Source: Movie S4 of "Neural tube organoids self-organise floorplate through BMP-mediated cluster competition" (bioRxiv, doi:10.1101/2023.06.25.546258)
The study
The authors grow neural tube organoids, each from a single mouse embryonic stem cell, in Matrigel. They give a retinoic acid pulse (250 nM, 18 hours, from Day 2) and study how cells expressing FOXA2, a floorplate transcription factor, become arranged without a notochord.

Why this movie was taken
It is one of several live recordings of a double-reporter line (R1 background). FOXA2-Venus is a fusion protein made from the endogenous FOXA2 locus; H2A-mCherry labels all nuclei. This file shows only FOXA2-Venus (green, brighter with more fusion protein); Movie 3 is the merged version with nuclei in magenta. Single panel, retinoic acid-treated organoid, no further perturbation stated. Light-sheet imaging, maximum intensity z-projection of stacks with 3 µm steps, so signals at different depths can overlap. Stacks every 15 min, from Day 3 (6 hours after retinoic acid removal) to Day 5. No clock or scale bar visible in the frames seen.

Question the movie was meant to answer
Where in the organoid is FOXA2-Venus signal found, and how do its position and brightness behave over time?

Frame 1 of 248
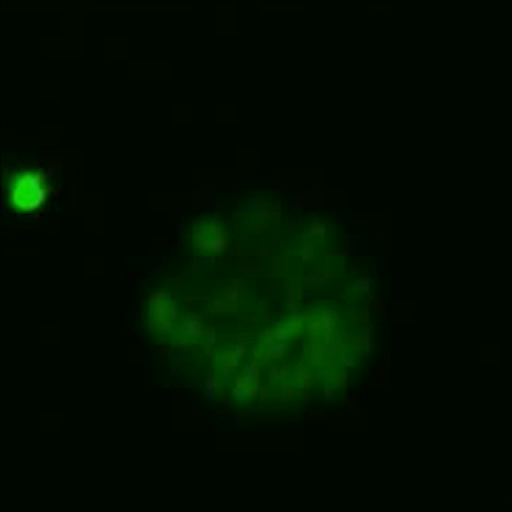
The organoid is a clone of neural progenitors grown from one mouse embryonic stem cell, normally organised as a polarised epithelium around a lumen. In the embryo, the notochord lies under the neural tube and secretes Sonic hedgehog, which induces FOXA2 in the overlying midline cells. FOXA2 helps make those cells floorplate, which then secretes Sonic hedgehog itself. Here there is no notochord, and the retinoic acid pulse reached the whole organoid, so no outside source marks a ventral side. The movie tests whether FOXA2-expressing cells nevertheless become confined to one region, and by what path.

Six hours after retinoic acid removal, many cells already contain FOXA2, but at low and unequal levels: FOXA2-Venus is weak and patchy around much of the organoid, with a few brighter cells or small groups set apart from one another. One side holds a broader, somewhat stronger patch, which may be an early bias or simply cells overlapping in the projection. The darker gap inside that patch could be lumen or FOXA2-low cells; without the nuclear channel I can't say. FOXA2 has therefore started broadly, without a single sharp domain. The intense isolated spot lies outside the tissue, probably a bead or debris, and shouldn't count as FOXA2 expression.

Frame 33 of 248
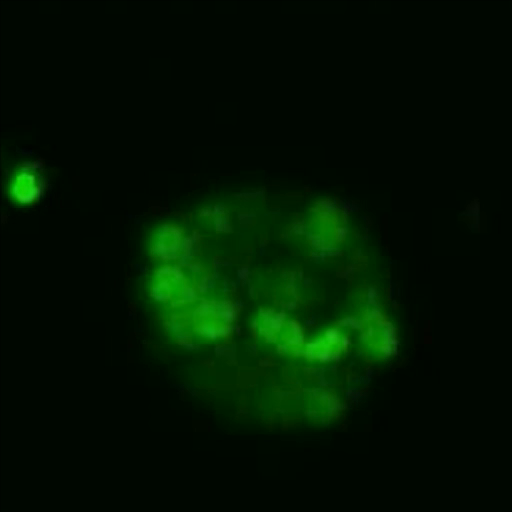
Neural progenitors that began with similar, low FOXA2 are now diverging. Over about six hours (every fifth frame repeats the one before, so 33 frames hold 26 stacks), FOXA2-Venus rises strongly in some cells while others stay dim, so brightness no longer varies around one weak level. Because this is a fusion protein, the rise means more FOXA2 is accumulating in those cells. Probably small differences in retinoic acid response are being amplified: in the mouse floorplate FOXA2 activates Sonic hedgehog and is activated by its signalling, a positive feedback loop (PMC10266736).

The high cells have not formed one domain. Several neighbours make up a compact group along one flank, a short chain crosses the projected middle, and others sit apart at the edge. The flank group built up gradually from scattered cells; local induction, division of high cells or cell movement could each explain this, and rotation or overlap in depth may contribute. The broad early patch did not simply intensify, and much of that side is now dim, so it looks less like a lasting bias.

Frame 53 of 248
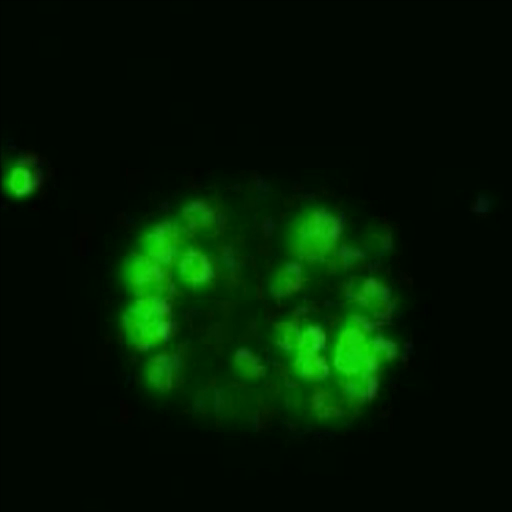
FOXA2-high cells are becoming more numerous and brighter, but they now gather in two competing territories rather than one. Over about four hours, the first flank group loosens into separate nuclei and ends as a crescent along the organoid's edge. Meanwhile the chain across the middle breaks up, and a second, brighter cluster builds on the opposite flank. A few FOXA2-positive cells remain alone between them.

The cells change neighbours within a few frames, so the pattern isn't simply brightening in place. Movement within the epithelium, including nuclei shifting between its apical and basal sides, probably contributes, as does division; some close pairs could be sisters, but no division can be followed here. Rotation might mimic some of this.

The faint FOXA2 between bright cells begins to drop, but only modestly and mainly in the upper middle, where it falls by about a quarter while the H2A-mCherry signal there holds. Across the rest of the organoid the weak level hardly changes. Contrast between cells therefore grows mostly because high cells gain FOXA2; loss in low cells is only starting, and its cause is not shown by this reporter.

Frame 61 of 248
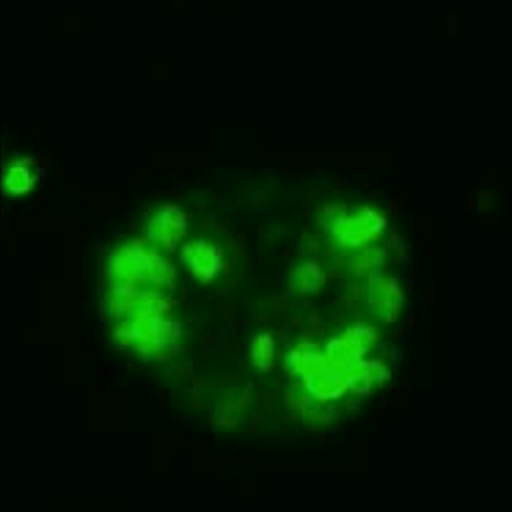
FOXA2-high cells are coalescing locally, with small groups fusing into larger ones over about 1.75 hours. Two bright groups on the flank opposite the crescent close their gap within about 15 to 30 minutes, and then remain one compact cluster. That is too fast for cells in between to switch on FOXA2 and accumulate it, so the groups probably moved together, perhaps through preferential adhesion or tissue folding, although overlap in depth could mimic contact. The crescent also tightens, more slowly, while the lone cells beside each territory stay separate.

Above the new cluster, a large, round, diffusely labelled cell dims and spreads over about 45 minutes; in the next stack, two small, bright nuclei lie at its place, and they then draw together into one bright focus. This could be a division, with FOXA2-Venus dispersing as the nuclear envelope breaks down and re-concentrating in daughters, but cells changing depth would look similar, and the crowded nuclear channel shows no clear mitotic figure. This flank thus holds a second focus, and "two territories" was too simple.

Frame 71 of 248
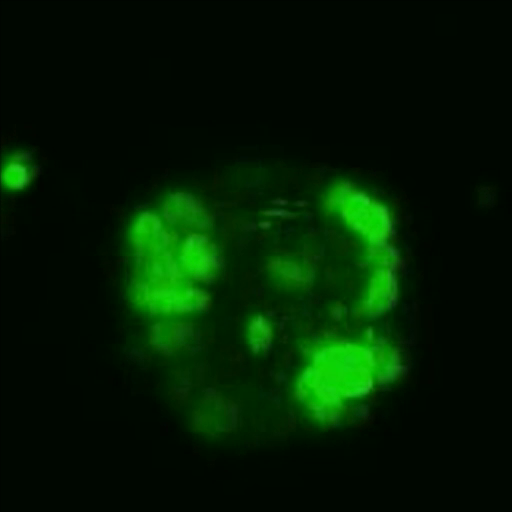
FOXA2-high cells are consolidating into fewer, tighter territories over about two hours, mostly by rearrangement rather than new expression. The crescent shifts inward until it meets the bright cell that had stood apart from it. That cell hardly moves, so lone cells can be absorbed after all. The nuclear channel shows the organoid's own edge staying where it was on that side, so the crescent's nuclei have moved deeper into the tissue, or the organoid has rotated, rather than the whole flank pulling in; contact in projection doesn't prove adhesion.

On the opposite flank, the lobed cluster becomes a compact mass, consistent with cells maximising contact with one another. The upper focus stretches along the organoid's edge into a nearly continuous arc with its brightening neighbours, separated from the mass by dimmer cells. Small FOXA2-positive specks appear beside the mass as its inner lobe breaks up, then mostly disappear; they may be fragments of a dying cell. Two central cells stay isolated, one dim and one brighter, so incorporation isn't universal.

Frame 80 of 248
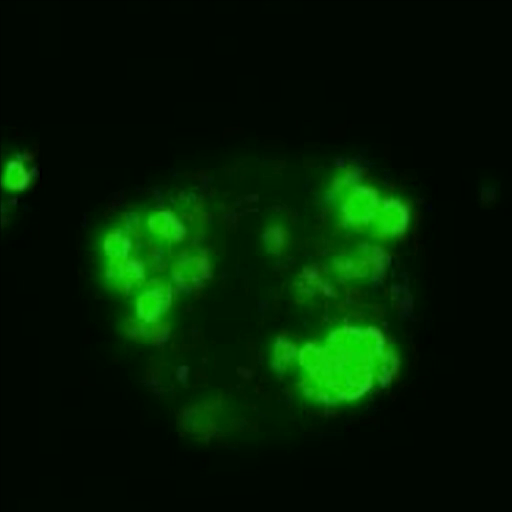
FOXA2-high cells are still sorting between unequal, reversible territories. Over about 1.75 hours, the brightest mass widens abruptly toward the brighter lone central cell, which has drifted slightly toward it, and the two stay in apparent contact. Capture therefore seems to involve the group reshaping as well as the cell moving, consistent with preferential adhesion, though depth overlap remains possible.

The other territories loosen. The former crescent opens into separate bright nuclei around a dimmer centre, so its earlier tightening was not permanent. The upper arc breaks: its bright pair persists while the linking cells dim and shift inward, perhaps losing FOXA2 or changing depth.

Specks reappear between arc and mass, ending as a patchy cluster farther inside, and briefly beside the crescent. Fragmentation thus recurs rather than ending as I suggested; cell death is plausible, but unproven. The mass is near display saturation, so its FOXA2 gain cannot be judged.

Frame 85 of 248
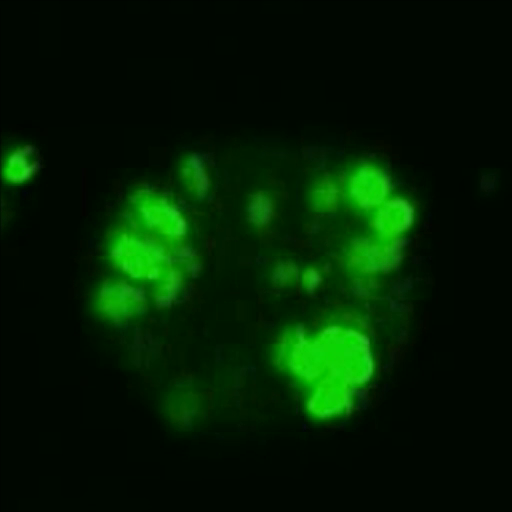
FOXA2-high cells keep regrouping within their territories, without the territories merging. Over about an hour, the opened crescent closes again into a tight stack of nuclei, while a dimmer cell leaves it along the organoid's edge. Contacts are therefore lost and regained quickly, as expected if cohesion competes with nuclear migration and tissue movement. The captured central cell stays flush against the brightest mass, which pushes a lobe toward the organoid's edge and shows a cleft, so it is a deformable group of cells.

In the upper arc, the dimmed linking cells brighten modestly and rejoin the bright pair, favouring a change of position or depth over lasting FOXA2 loss. A dim cell separates from the pair's inner side.

The patchy cluster resolves into a rounded, nucleus-sized body, which weakens my death reading there. A smaller, bright spot then appears and moves beside it; this could be a condensed fragment or a nucleus changing depth.

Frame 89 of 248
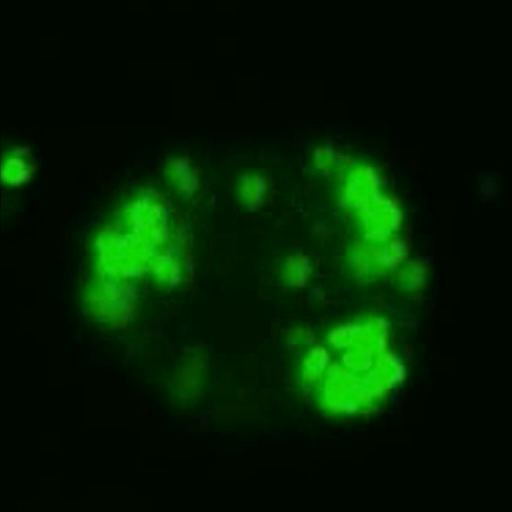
FOXA2-high cells keep exchanging positions inside their territories, and the brightest mass is the most active. Over about 45 minutes, its cells briefly open around a dim centre; its inner side then becomes broad and diffuse, and within one 15-minute step gives way to a small, sharply bright nucleus beside a fainter one. As before, this would fit FOXA2-Venus dispersing at mitosis and returning to daughter nuclei, but nuclei changing depth could look the same. The captured central cell can't be followed through this, so its incorporation is less certain than I implied.

The upper arc becomes nearly continuous as its bright pair presses together and meets the linking cells. A moderately bright cell appears at its lower end and persists, extending it toward the mass, though a gap remains. The crescent's nuclei also pack together.

The small central spot fades to a trace while its rounded neighbour brightens and persists, supporting a FOXA2-positive nucleus there; the spot's identity remains open.

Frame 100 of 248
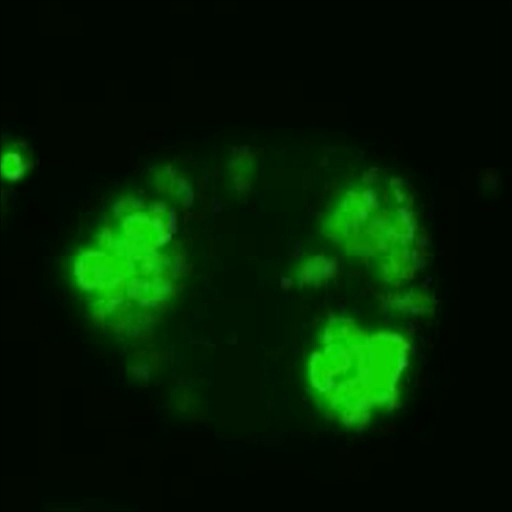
The three FOXA2-high territories persist without merging, while cells keep rearranging inside each one. Over about 2.25 hours, the brightest mass reabsorbs its small inner nucleus, loosens into separate nuclei, arranges them in a ring around a dim centre, then largely closes again. The ring could be a transient rosette around a shared apical point, but without an apical marker that's a guess. The former crescent becomes a broader, rounded cluster of bright nuclei; it now covers about a third more area than the mass, and its summed FOXA2-Venus at least matches it, so no clear winner exists. Meanwhile the weak FOXA2 in the rest of the tissue keeps falling.

The upper arc compacts, then dims and spreads into patches within about half an hour. Several cells are unlikely to degrade FOXA2 together that fast, so a shift in depth or orientation is likelier.

Near the crescent, one dim nucleus lengthens and fades, and 15 minutes later two equally faint nuclei lie in its place. They move apart for about 45 minutes, then draw partly back together, consistent with division of a FOXA2-low cell. Both stay outside the territories. The central cell drifts toward the arc but remains isolated.

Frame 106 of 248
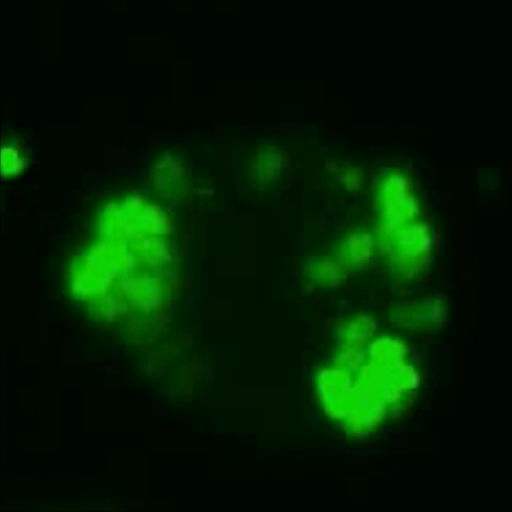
FOXA2-high cells in the upper arc recover their brightness and regroup, so the earlier dimming was not lasting FOXA2 loss. Within about 30 to 45 minutes, the diffuse patches give way to several sharp, bright nuclei along the organoid's edge, which pack into a stack within the 1.25-hour interval. Such rapid, joint recovery favours tissue tilting or nuclei changing depth over new synthesis.

As the patches resolve, a separate nucleus appears on the arc's inner side and shifts down beside the central cell. The pair now forms a short chain almost reaching the arc, so the central cell is no longer isolated, though it has gained a neighbour rather than clearly joined a territory.

The brightest mass becomes notched as cells on its inner side dim, one ending as a nucleus at its margin; depth change or mitotic dispersal could explain this. The former crescent reshuffles but stays whole. The two faint nuclei beside it dim and come closer until they blur together. That doesn't argue against division, since sister nuclei can come back together as they move within the epithelium. The territories remain unmerged.

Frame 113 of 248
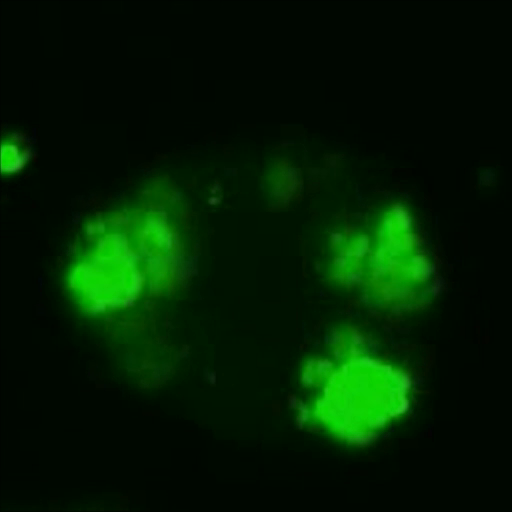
FOXA2-high cells are drawing nearby dimmer cells toward their territories, while the gaps between territories remain. Over about 1.25 hours, the elongated cell lying between the upper arc and the brightest mass shifts up and blends into the arc's base, leaving the space between them clearer. The central pair also moves closer to the arc, then becomes a patchy cluster beside it, leaving only a narrow gap. Preferential adhesion could produce this, but so could tissue contraction or tilt, since the arc itself shortens and shifts down.

The brightest mass closes its notch and rounds up, as a cohesive group would, yet a smaller nucleus emerges on its inner side midway and stays beside it. Compaction and local release therefore coexist.

The former crescent briefly shows nuclei around a dim centre, then separates into a bright outer core and dimmer inner nuclei. This could be nuclear movement or a change of depth. A FOXA2-low cell from above comes to touch it without brightening, so contact has not visibly raised its FOXA2 yet.

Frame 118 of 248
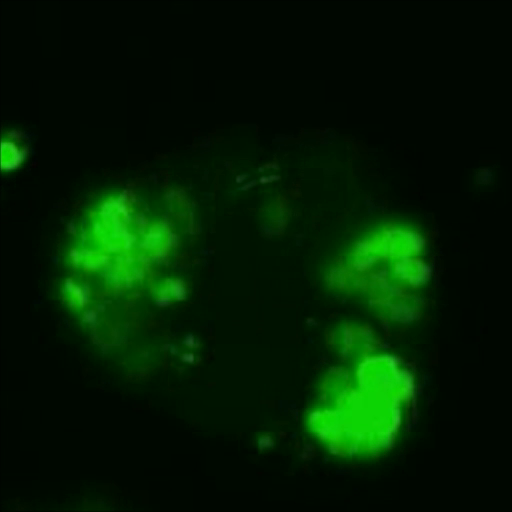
FOXA2-high cells are joining in one territory while spreading apart in another. Over about an hour, the central pair closes its remaining gap with the upper arc within about 30 minutes and stays in contact, ending as the inner end of an arch of nuclei. That is too fast for new FOXA2 accumulation in between, so movement or tilt is likelier. The cells at the arc's base stay dim, so joining has not yet evened out FOXA2.

The former crescent does the opposite: its bright core breaks up along the edge, leaving one nucleus behind as others gather farther up, and a nucleus brightens on its inner side, perhaps by changing depth. Its summed FOXA2-Venus starts to fall from its earlier peak, so it is not only spreading but weakening. The dim cell touching it remains dim.

The brightest mass stretches into lobes, so its rounding was temporary, but its total does not fall. Small fragments at its inner margin detach and move away, probably debris from a dying cell. It still does not merge with the arc.

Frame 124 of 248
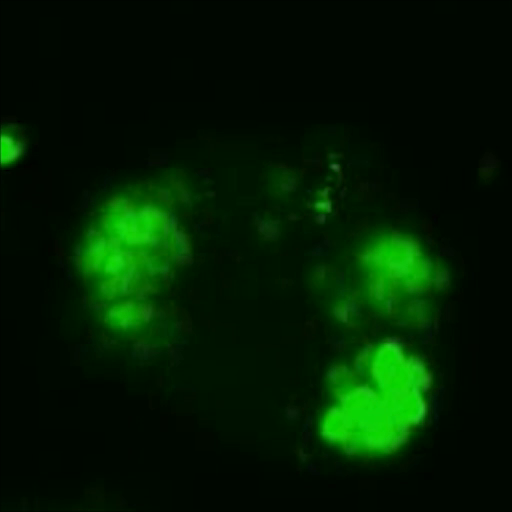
FOXA2-high cells regroup on one flank while the upper arc loses its weaker members. Over about 1.25 hours, the former crescent gathers its scattered nuclei, including the one left behind at the edge, into a rounded cluster with one nucleus still distinct at its lower end. Its spreading was therefore reversible, as expected if cohesion repeatedly pulls cells back. Its brightness does not return with its shape: regrouped, it stays dimmer than at its peak, while the brightest mass holds its level.

The upper arc shrinks to a bright core with dim nuclei around it. Its inner end fades and separates, so the central pair's joining was not secure. The dim cell touching the brightest mass fades, and small nuclei later lie nearer the arc's base. It may have moved or changed depth, but the gap between territories is clearer. The mass stays lobed, and its inner neighbours remain dim despite contact.

Fine specks and streaks appear in different places around the dark centre between frames, too fast for crawling cells; they are probably debris drifting in a fluid-filled lumen.

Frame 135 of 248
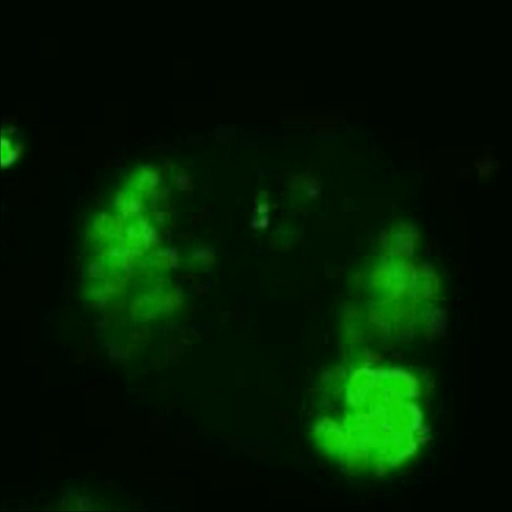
FOXA2-positive cells again link the upper arc to the brightest mass, as dimmer cells did many hours earlier before a gap opened between these territories. Over about 2.25 hours, dim cells at the arc's base extend downward. Midway they meet the mass's upper inner side, and the faint bridge holds for the remaining hour. Its cells stay much dimmer than the mass, so this is a connection rather than a merger. Cell movement or tissue bending could create it, and overlap in depth remains possible. The arc's core also dims, and its summed FOXA2-Venus is now about half of its level six hours before.

The mass stays cohesive while rearranging: its lobes round up, clefts briefly separate its cells, and these close as one lobe remains toward the lumen side.

The former crescent dims and blurs, then resolves into smaller, sharper nuclei stretched along the edge, with one dim cell on its inner side; its total is down to about 60% of its peak. The mass has not faded, so bleaching is unlikely to be the cause. Two faint cells near the top persist without brightening or joining, so low FOXA2 can be maintained outside territories.

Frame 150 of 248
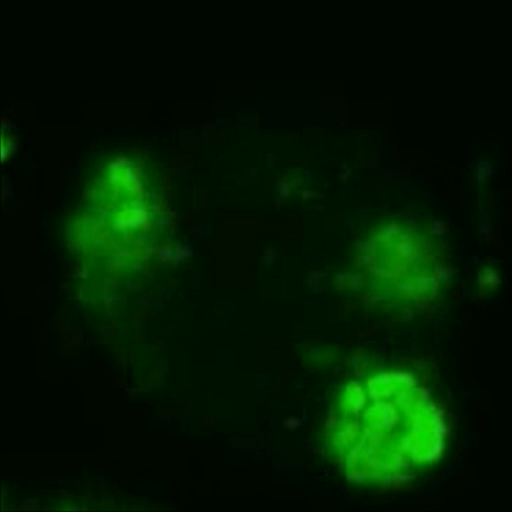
The FOXA2-high territories are becoming more unequal: the brightest mass stays cohesive while the other two weaken. Over about three hours, its nuclei open around a dim centre, partly close with clefts between them, then form a ring and end as a rounded cluster of distinct nuclei. The recurring ring makes a rosette around a small lumen or shared apical point more plausible, though still unproven.

The bridge to the upper arc thins within about an hour and then breaks at the arc's end. Its dim cells stay beside the mass, so this contact lasted only about 1.5 hours in all. The arc becomes a diffuse patch: its brightest cells dim, yet its total hardly changes, so spreading or depth explains this step better than FOXA2 loss. A small FOXA2-positive body moves away from its outer edge, perhaps an extruded cell or fragment.

The former crescent dims from its lower end, leaving two bright nuclei, and its inner neighbour fades late. Its total falls by more than a quarter while the mass's holds and H2A-mCherry there does not drop, which favours FOXA2 loss; that would fit competition between territories.

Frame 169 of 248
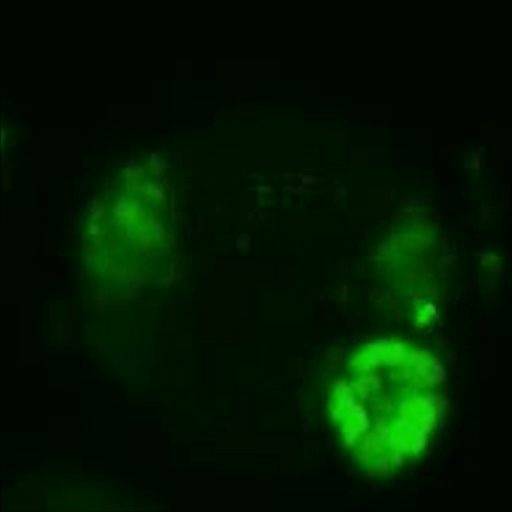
The FOXA2-high cells of the brightest mass settle into a ring lasting about three hours, while the other territories keep weakening. Over about 3.75 hours, nuclei move aside from the centre in the first 75 minutes; the ring then elongates and rounds up again without closing. This persistence favours organised epithelium around a lumen or fold over a passing gap. In the nuclear channel, small bright H2A-mCherry spots overlie the dim centre, like those scattered through the organoid's interior; they could be debris in a small lumen or nuclei at another depth.

At the rim facing the upper arc, a compact bright body first lies just outside, then meets the rim again and breaks into a mottled group of fragments, which detaches and condenses into a small, irregular body that moves toward the arc. This looks like a dying, expelled cell, though death is unproven. The dim bridge cells fade from beside the mass.

The former crescent's two bright nuclei dim into a mottled patch. It and the arc lose roughly half their FOXA2-Venus while the mass gains slightly and H2A-mCherry persists, so FOXA2 loss is likelier than deeper position. A small body appears inside the crescent, drifts through the dark interior, then largely disappears, probably shed material.

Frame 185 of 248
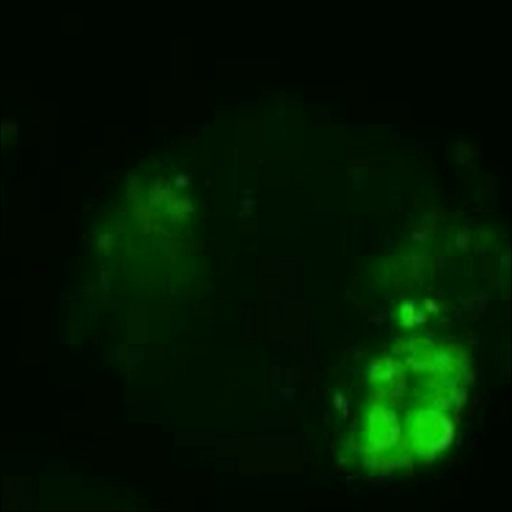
The brightest mass is becoming the organoid's dominant FOXA2 domain, because its rivals fade far more than it does. Over about 3.25 hours, the former crescent drops to a faint patch and the arc to a diffuse trace, each losing three quarters or more of its remaining FOXA2-Venus, while the mass loses only about a fifth. Nuclei still fill both fading regions in the H2A-mCherry channel, so progressive FOXA2 loss is now more likely than a depth change or loss of the tissue, although a projection can't tell whether they are the same nuclei.

Within the mass, the continuous rim resolves into separate nuclei. The upper rim dims while two large, rounded nuclei at the base stay very bright, so FOXA2 levels are uneven even among neighbours. Cells partly cover the dim centre midway, then it reopens, so the ring I called lasting is still being remodelled.

A second bright body emerges at the rim facing the arc and joins the first outside. Both stay in the gap, changing shape without rejoining, and overlie brighter than average H2A-mCherry, which supports repeated cell expulsion, probably with death. Small bright spots near the former crescent shift and vanish within hours, so they don't signal recovery there.

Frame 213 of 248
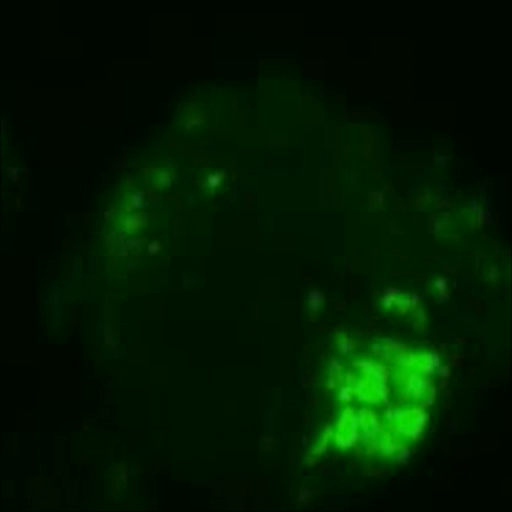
The dominant FOXA2-high domain becomes a packed group of bright nuclei, while FOXA2 outside it stays sparse and weak. Over about 5.5 hours, cells cover the ring's dim centre within the first hour or so, and later only narrow clefts separate the nuclei. The ring has therefore closed for several hours, which weakens the case for a stable lumen. The dimmer upper rim becomes bright too, consistent with neighbours evening out FOXA2, or with nuclei shifting in depth.

A bright nucleus pushes out at the mass's lower corner, and a thin, tapered extension is there at the end. Because FOXA2 is nuclear, this is probably a squeezed or stretched nucleus, or a fragment.

The arc's haze fades, leaving faint spots along the edge; the nuclear channel shows loose nuclei spilling out of the organoid on this flank, so some FOXA2-positive cells there may have left the epithelium. The former crescent resolves into small, scattered spots, several lasting hours. Many overlie unusually bright H2A-mCherry, which favours condensed remnants over a surviving territory. The expelled bodies change shape without rejoining, and another dim body moves inward from the mass, suggesting continued shedding.

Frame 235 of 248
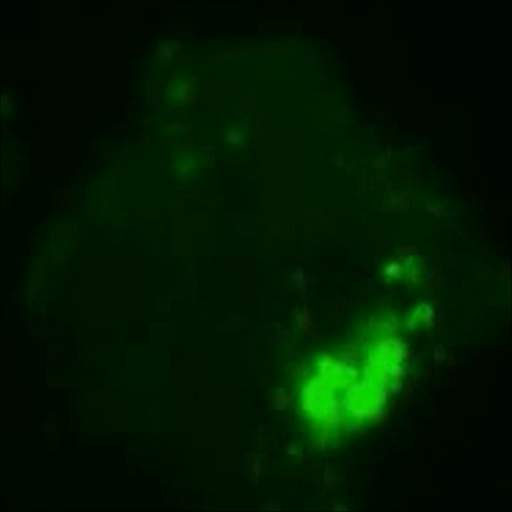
FOXA2-high cells now occupy essentially one domain, which holds together while its nuclei rearrange. Over about 4.5 hours, they first move aside again into a complete ring around a dim centre, clearest in the second hour, and then close it. The ring therefore recurs after hours of closure, which revives the idea of a rosette around a small lumen or shared apical point that opens and shuts. Next, a bright nucleus at the lower corner stands apart and is drawn back beside its neighbours; the group ends slightly smaller in projection, with lobes separated by a cleft. This fits cohesion outlasting nuclear movement, though tilt could also shrink its outline. The upper, lumen-facing part dims again, so the evening out of FOXA2 I suggested didn't last, or reflected depth.

The thin extension curls, rounds up and disappears within about two hours, making a fragment more likely than a lasting stretched nucleus. Another bright body emerges late toward the expelled ones, suggesting that shedding continues.

The former crescent's residual spots dim and shift together as the organoid bulges upward. Weakly FOXA2-positive tissue is apparently carried by growth or folding rather than migrating to the mass. The arc's spots nearly vanish.

